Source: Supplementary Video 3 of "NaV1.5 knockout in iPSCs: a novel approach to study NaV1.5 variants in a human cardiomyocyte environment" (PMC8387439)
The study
The authors use CRISPR/Cas9 to knock out NaV1.5, the cardiac sodium channel, in a human iPSC line, differentiate the cells into cardiomyocytes, and characterise their electrical activity and calcium handling.

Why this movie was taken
It compares electrical activity across confluent monolayers on 13 mm coverslips. Left panel labelled Control, right panel NaV1.5 KO (the supplement's caption gives the opposite sides; the labels in the frames are followed here). Cells are stained with di-4-ANEPPS, a voltage-sensitive dye, treated with blebbistatin to stop contraction, kept at 37 °C and paced at 1 Hz through electrodes at the lower edge of the preparation. The colour inside each circle is normalized fluorescence intensity, blue (0) to red (60000). The camera ran at 500 frames/s (2 ms per frame); the printed clock runs from 0 to 738 ms. Scale bars 1 mm. The frames do not name the dye; a similar calcium movie exists (Video 4), so the identification rests on file number.

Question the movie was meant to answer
How does the voltage signal change over space and time after pacing in each monolayer?

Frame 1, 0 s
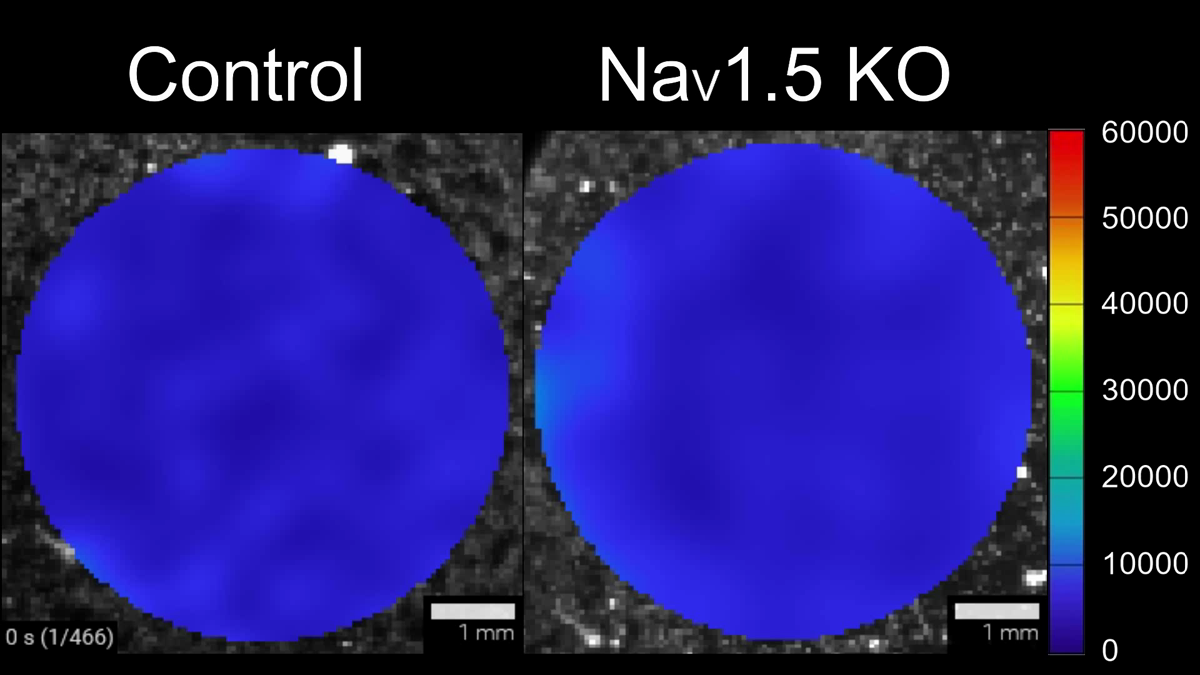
Each circle is a sheet of human iPSC-derived cardiomyocytes, control beside NaV1.5 knockout, coupled to one another through gap junctions. In a working sheet, a pacing pulse brings cells near the electrode, here at the lower edge, to threshold. NaV1.5 channels open within about a millisecond, and the inward sodium current drives a fast upstroke. Current passing into resting neighbours depolarises them in turn, so excitation travels as a wave; L-type calcium current then holds the plateau until potassium currents repolarise the membrane. Without NaV1.5, the upstroke probably has to rely mainly on calcium current, which is smaller and activates more slowly. The experiment asks whether the knockout sheet can still conduct, and how much more slowly. The dye, presumably di-4-ANEPPS, reports membrane voltage, and blebbistatin uncouples contraction so that movement does not mimic a signal.

Both sheets are now at rest between beats: nearly all cells sit near the bottom of the normalized scale, with no wavefront at the paced edge. The faint mottling in the control is probably noise. One margin of the knockout reads somewhat higher, up to about a fifth of the scale; this could be incomplete repolarisation or early activity there, but weak edge signal amplified by normalization would look the same.

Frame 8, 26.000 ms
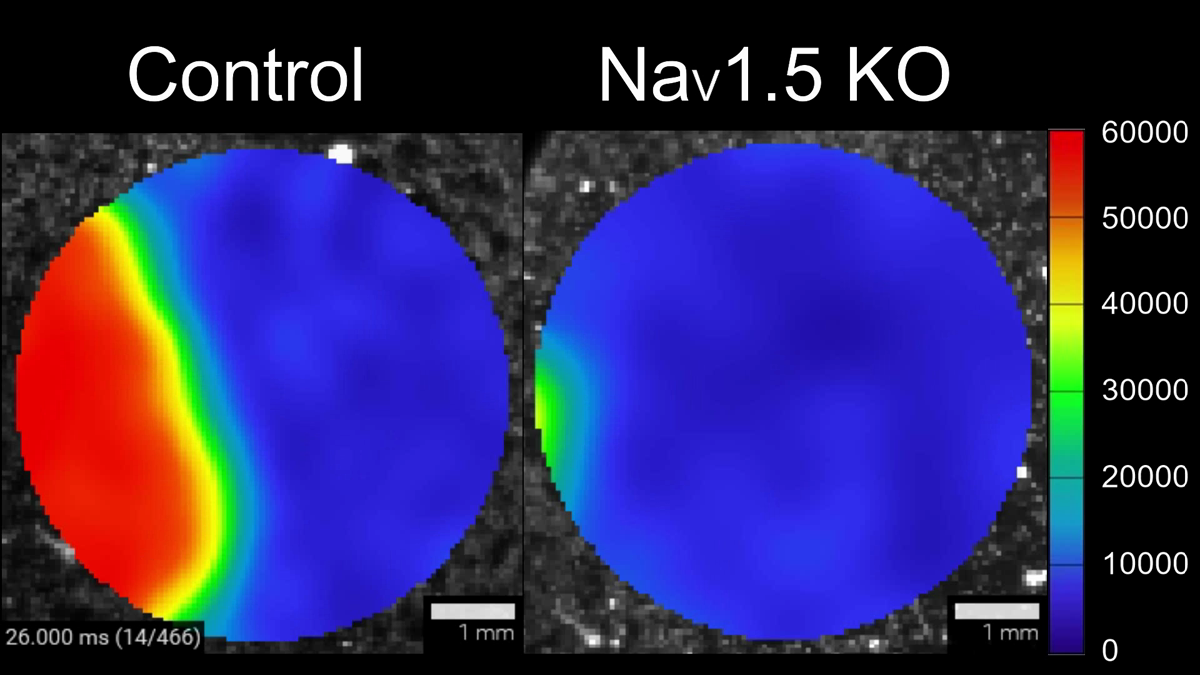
The control sheet is now conducting an action potential, while the knockout is only beginning to depolarise at one margin. The first control cells fire between 6 and 14 ms, reach the top of the scale by about 20 ms and stay there. They form a sharp front followed by plateau, as expected when sodium current brings each coupled neighbour quickly to threshold. By 26 ms about a third of the sheet is excited; by the scale bar, the front moves at roughly 12 cm/s.

In the knockout, the brightest cells of one margin climb from about 11,000 at 0 s to 23,000 by 18 ms and just over half scale by 26 ms, with little spread inward. This gradual rise fits an upstroke carried by a smaller inward current, probably calcium, though spatial smoothing blurs local timing. Depolarisation there is clear from about 6 ms onward; the faint brightness at 0 s is too small to tell from an edge offset.

Both waves enter from the side of the sheet rather than its lower edge, so these circles, about 6 mm wide, may be rotated or cropped relative to the electrodes.

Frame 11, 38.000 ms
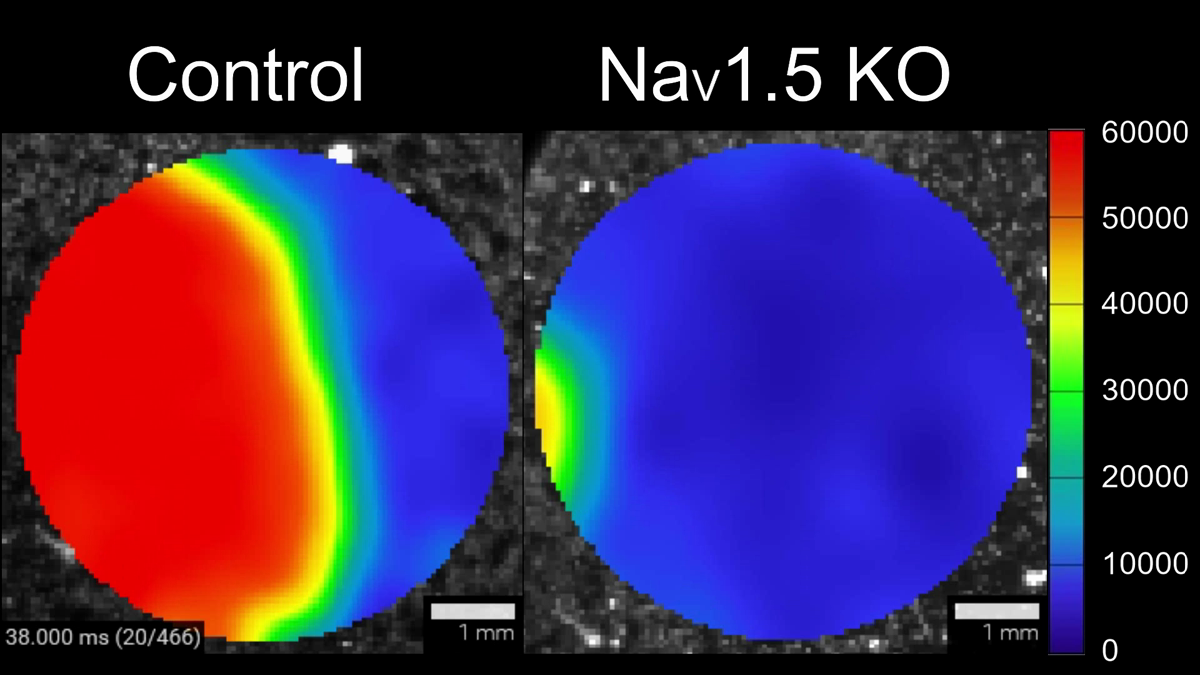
The control sheet keeps conducting at a steady pace, and its excited area grows from about a third to roughly 60%. The front advances about 1.4 to 1.6 mm in 12 ms, or 12 to 13 cm/s, so each row of cells is still delivering enough current to bring the next to threshold. The upper part of the tilted front has drawn nearly level with the lower part, which suggests no major block or poorly coupled region in its path. Cells behind the front stay at the top of the scale, in plateau.

The knockout's excited patch brightens from just over half to about 70% of the scale, but its mid-level contour moves inward only about 0.2 to 0.3 mm, or roughly 2 cm/s. Part of that shift may be local brightening rather than spread. A small, curved patch with weak inward current probably struggles to charge the many resting neighbours draining it. Weaker gap-junction coupling could also slow it, and voltage imaging alone cannot separate the two.

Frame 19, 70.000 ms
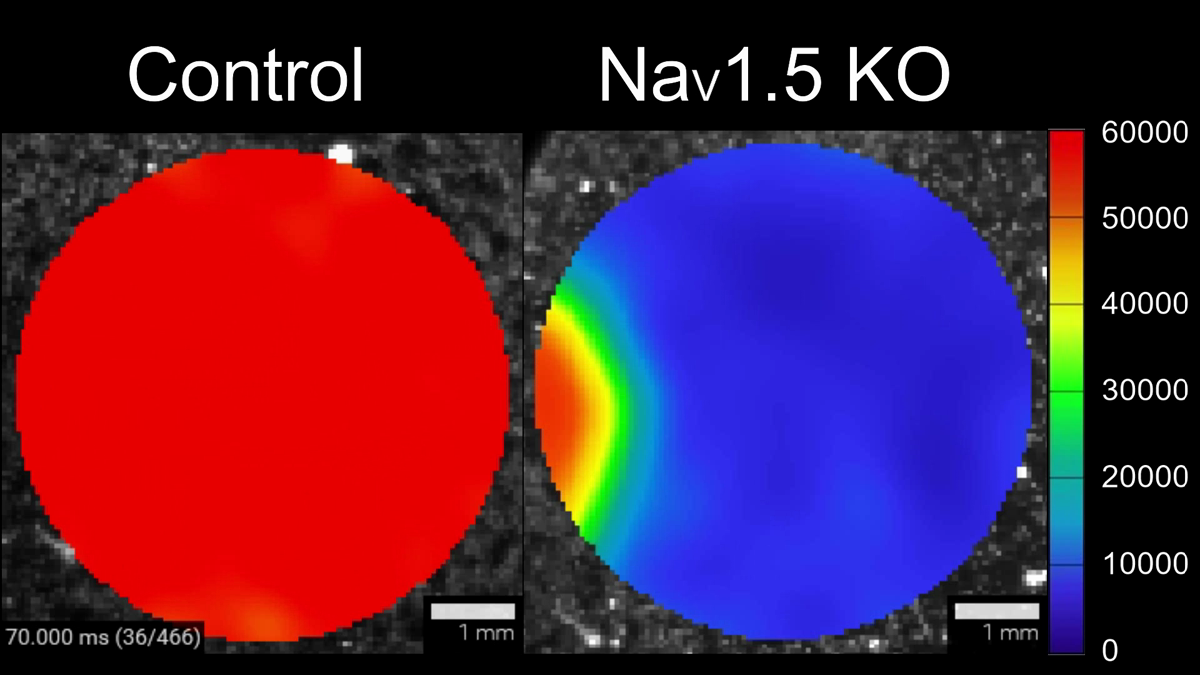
The control sheet finishes its activation, and the knockout now shows a true, slow wave. Control excitation covers the last 2 mm or so in about 18 ms, still near 12 cm/s, reaching the far edge at about 57 ms. By 66 ms the whole sheet is in plateau, including cells that fired almost 60 ms earlier. A plateau outlasting transit should leave cells refractory behind the front, preventing the wave from turning back.

In the knockout, low, middle and high voltage contours all advance inward by about 0.6 mm in 32 ms, near 2 cm/s, about six times slower. This parallel shift argues against mere local brightening, my earlier concern. The excited margin lengthens from about 1.7 to 2.9 mm, so its source of current broadens. Both fronts are similarly wide, so knockout cells probably take several times longer to depolarise as the wave passes, as expected without NaV1.5, although smoothing exaggerates this rise time.

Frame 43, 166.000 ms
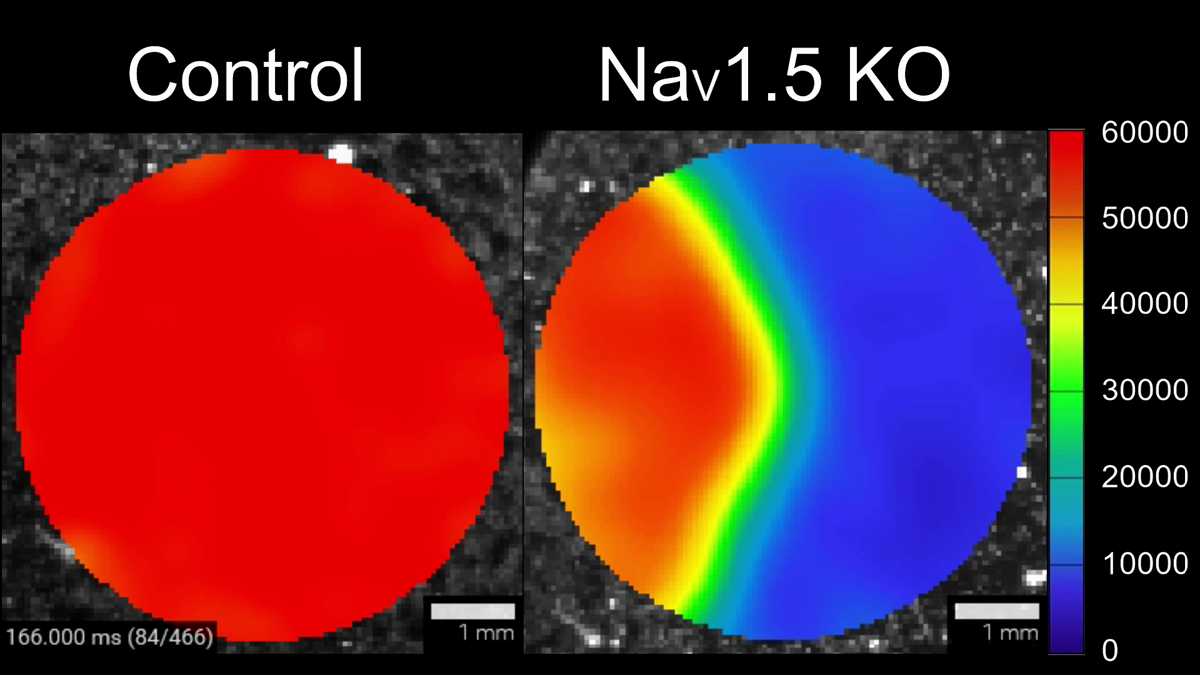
The knockout sheet propagates its action potential without faltering, but slowly: between 70 and 166 ms the front advances about 2 mm, still near 2 cm/s, leaving about two fifths of the cells excited. The control crossed its whole sheet in roughly 50 ms. The knockout front does not speed up as it broadens to span nearly the full height of the sheet. That weakens my earlier suggestion that a small, curved source was the main brake; low inward current per cell, probably calcium current, or weaker coupling fits better. The front's width also changes little, so each row of cells is probably recruited by much the same slow upstroke.

Behind the front, most knockout cells hold a plateau, but the lower early-firing margin dims from near 50,000 to about 45,000. Cells there fired early, so repolarisation may be starting, though weak edge signal is possible. Control cells remain in plateau more than 100 ms after firing, with only faint marginal dimming that could be noise.

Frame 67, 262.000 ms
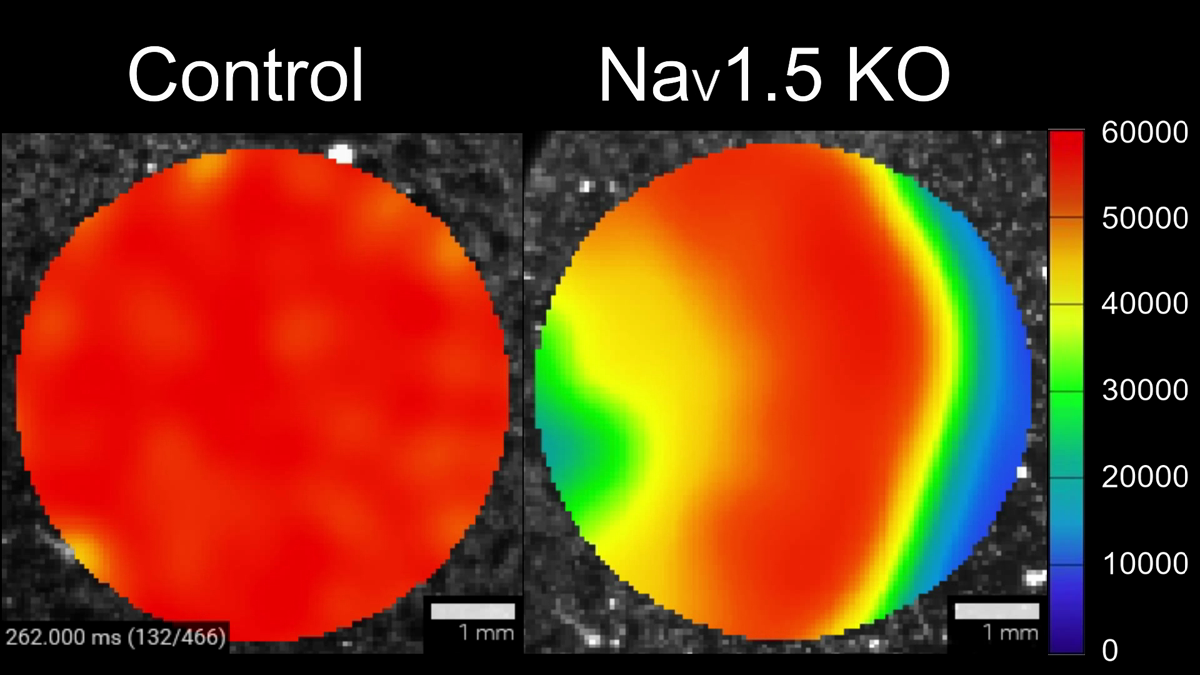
The knockout sheet now carries a depolarising front and a repolarising tail at once. The front covers another 2.3 mm in 96 ms, still about 2.3 cm/s, leaving less than 1 mm unexcited. Behind it, the lower left margin, among the first cells to fire, falls below half scale by about 240 ms and keeps dropping, so its earlier dimming was real repolarisation rather than weak edge signal. The decline then spreads inward in roughly the order of firing, as expected when calcium current wanes and potassium currents take over.

Action potentials at this margin last roughly 210 ms at half amplitude, so the excited stretch is only about 5 mm long, just short of the sheet's width. In other cardiac tissue, such short wavelengths favour re-entry; none appears here.

Control cells, though activated earlier, remain mostly above 50,000, with growing patches of mild dimming that probably mark slow plateau decline. The knockout margin therefore repolarises sooner, but one region cannot show that losing NaV1.5 causes this.

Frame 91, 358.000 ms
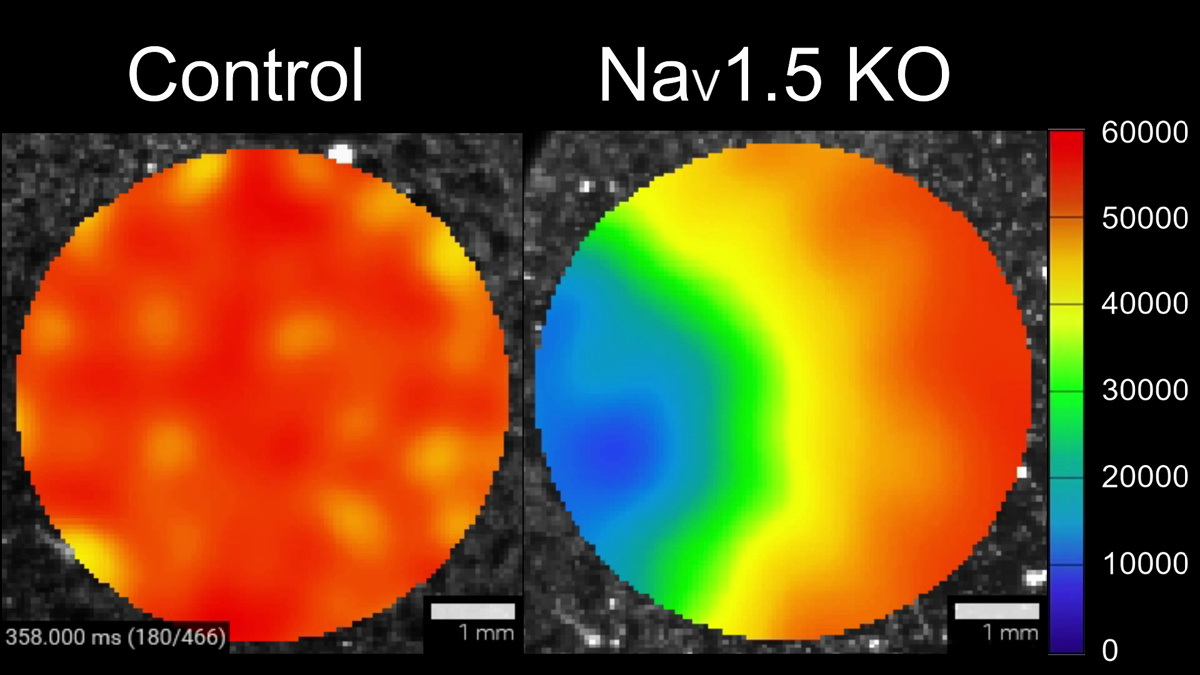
The knockout sheet finishes activating and is now well into repolarisation. The last cells, at the lower far edge, cross half amplitude by about 300 ms and reach plateau by about 320 ms, whereas the control finished at 57 ms. With no resting cells ahead and the tissue just behind still depolarised, the wave dies at the edge without turning back.

The half-amplitude tail advances about 1.2 to 2.3 mm in 96 ms, close to the front's speed, so knockout cells recover roughly in the order they fired. The cells now crossing half amplitude, 1 to 2.5 mm in from the early margin, have lasted about 200 to 235 ms, much like the margin itself. The tail is several times broader than the front, as expected when potassium currents gradually overtake waning calcium current.

Control cells, over 300 ms into their plateau, dim in persistent scattered islands. They fired nearly together, so local differences in duration probably set this pattern. The knockout's shorter action potential now extends beyond one margin. Losing NaV1.5 need not be the cause: the same laboratory reports longer action potentials in knockout cells under patch clamp (PMC10544896), so differences between these sheets could explain the shortening.

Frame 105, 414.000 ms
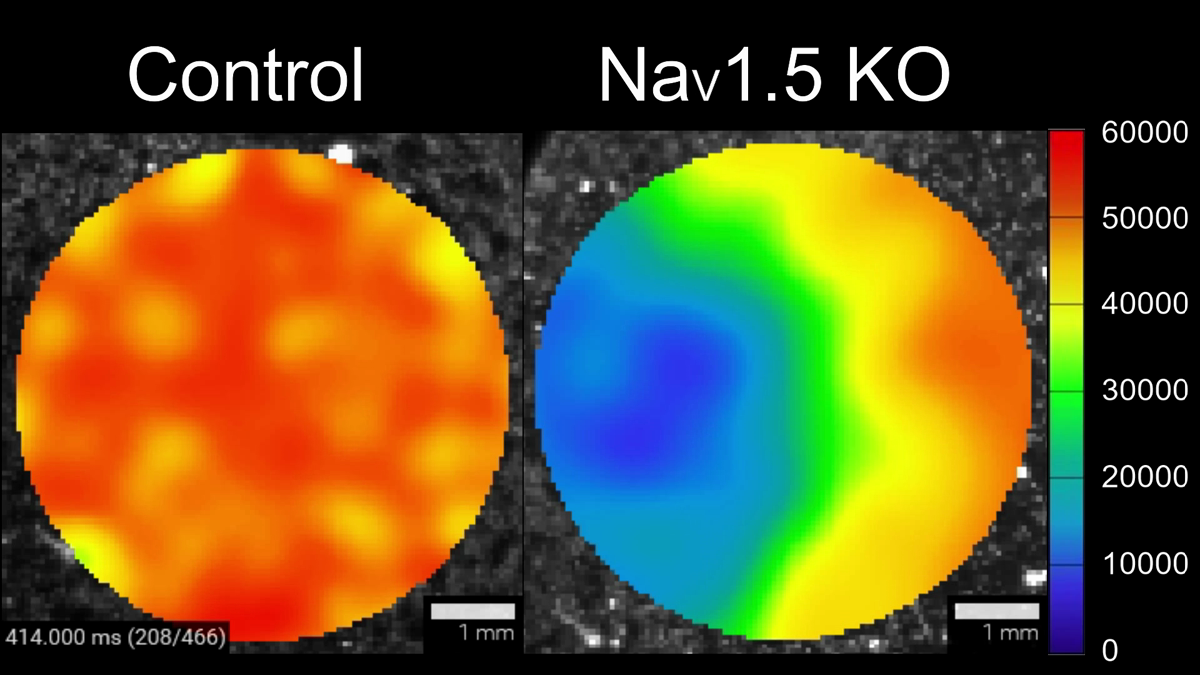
The knockout sheet goes on repolarising from the side that fired first, until roughly half its cells are below half amplitude. The half-amplitude tail advances about 0.9 to 1.5 mm in 56 ms, or 1.6 to 2.6 cm/s, on either side of the front's earlier speed. Repolarisation probably follows each cell's firing time plus its own action potential duration, so a tail that lags in places would mean slightly longer action potentials there. Far-edge cells also dim from about 54,000 to below 50,000, so the whole sheet is past its peak. The lowest voltages form an enlarging patch just inside the early margin; the margin's higher reading may be residual depolarisation or an edge effect of normalization.

Nearly all control cells stay above half amplitude, 350 to 400 ms after firing, making their action potentials at least 1.7 times as long as the knockout's so far. Their dim islands deepen in fixed places, consistent with local repolarisation differences, although uneven dye signal could contribute.

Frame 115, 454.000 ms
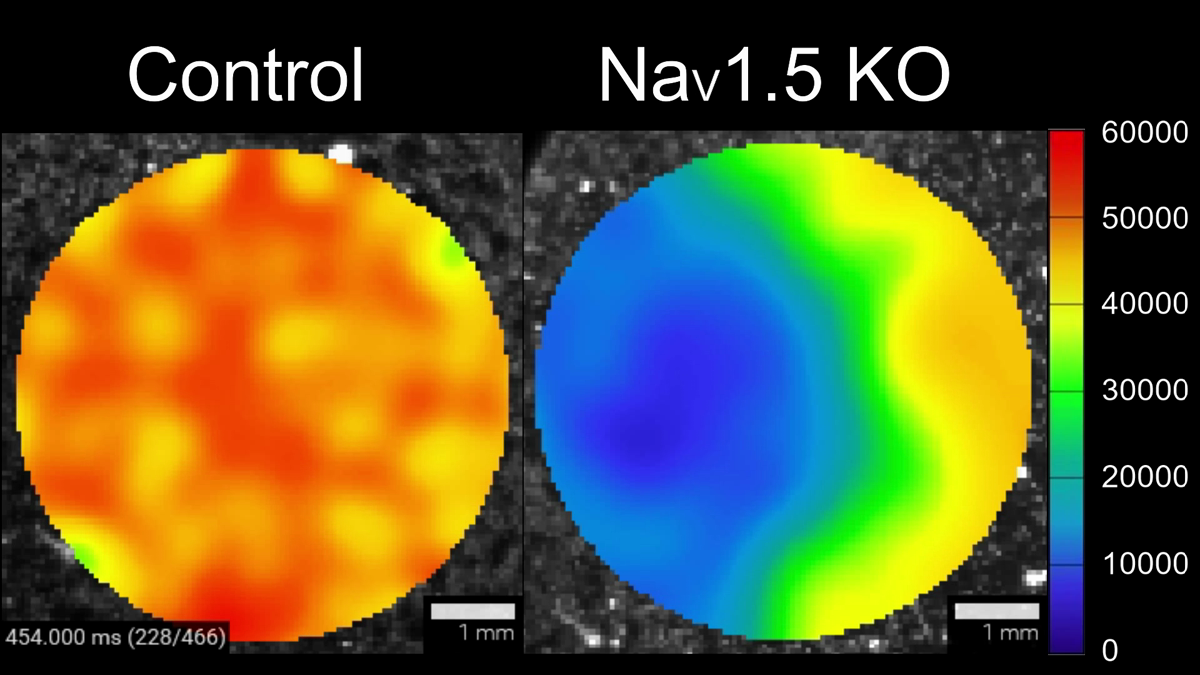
The knockout sheet keeps recovering in the order it fired, while the control is still in late plateau and declining everywhere at once. In the knockout, the half-amplitude tail moves 0.6 to 0.8 mm deeper in 40 ms (about 1.5 to 2.1 cm/s), no faster than the front was, so action potentials probably lengthen slightly toward the far side. Far-edge cells, about 175 ms past firing, slip from near 50,000 to about 44,000 as outward potassium current presumably begins to exceed inward calcium current.

Behind the tail, the low-voltage patch enlarges and its two lobes merge. The early margin shows no lasting change; it flickers between about 11,000 and 13,000, so its recovery is essentially complete and the remaining excess could be an edge effect of normalization.

Control cells drop only from about 50,000 to 48,000. The dim islands widen, and two marginal spots approach half amplitude, but no directional tail forms, as expected after near-simultaneous firing. Most control action potentials now exceed 400 ms, about twice the knockout's.

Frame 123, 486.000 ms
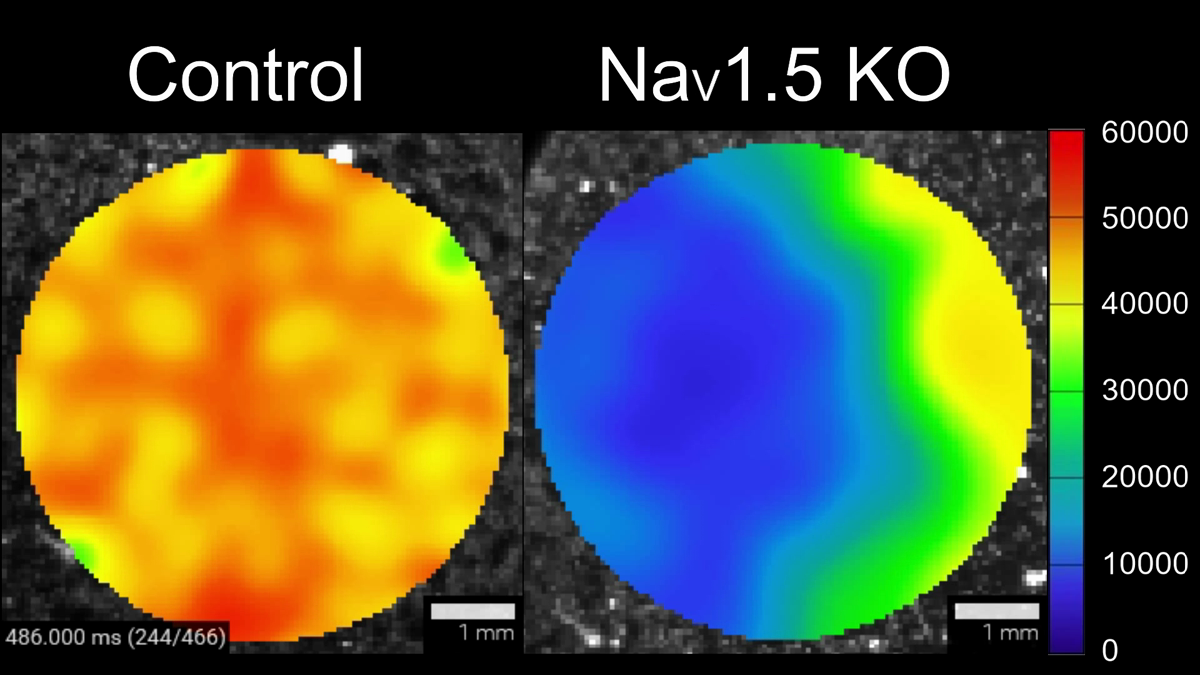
The knockout sheet is pulling its last depolarised cells back toward rest, and the part still above half amplitude shrinks from over a third to about a fifth. The half-amplitude tail moves roughly 0.4 to 0.7 mm in 32 ms over most of the sheet, 1.2 to 2.1 cm/s, still slower than the front was, and about 1 mm near the lower edge. Action potentials therefore probably lengthen slightly toward the far side, but less so lower down. Far-edge cells decline together with the tail's approach, from about 44,000 to 41,000.

Recovered cells behind the tail do not fire again despite their coupling to depolarised neighbours. The voltage gradient is broad, so current across it is probably too weak, and cells closest to it are probably still refractory. The low-voltage region enlarges, but its deepest lobes separate and rejoin between frames, so the merger I noted earlier was probably noise.

Control cells sink only from about 48,000 to 46,000, again without a directional tail. Most have now stayed above half amplitude for over 425 ms, so their balance of inward and outward current is shifting slowly.

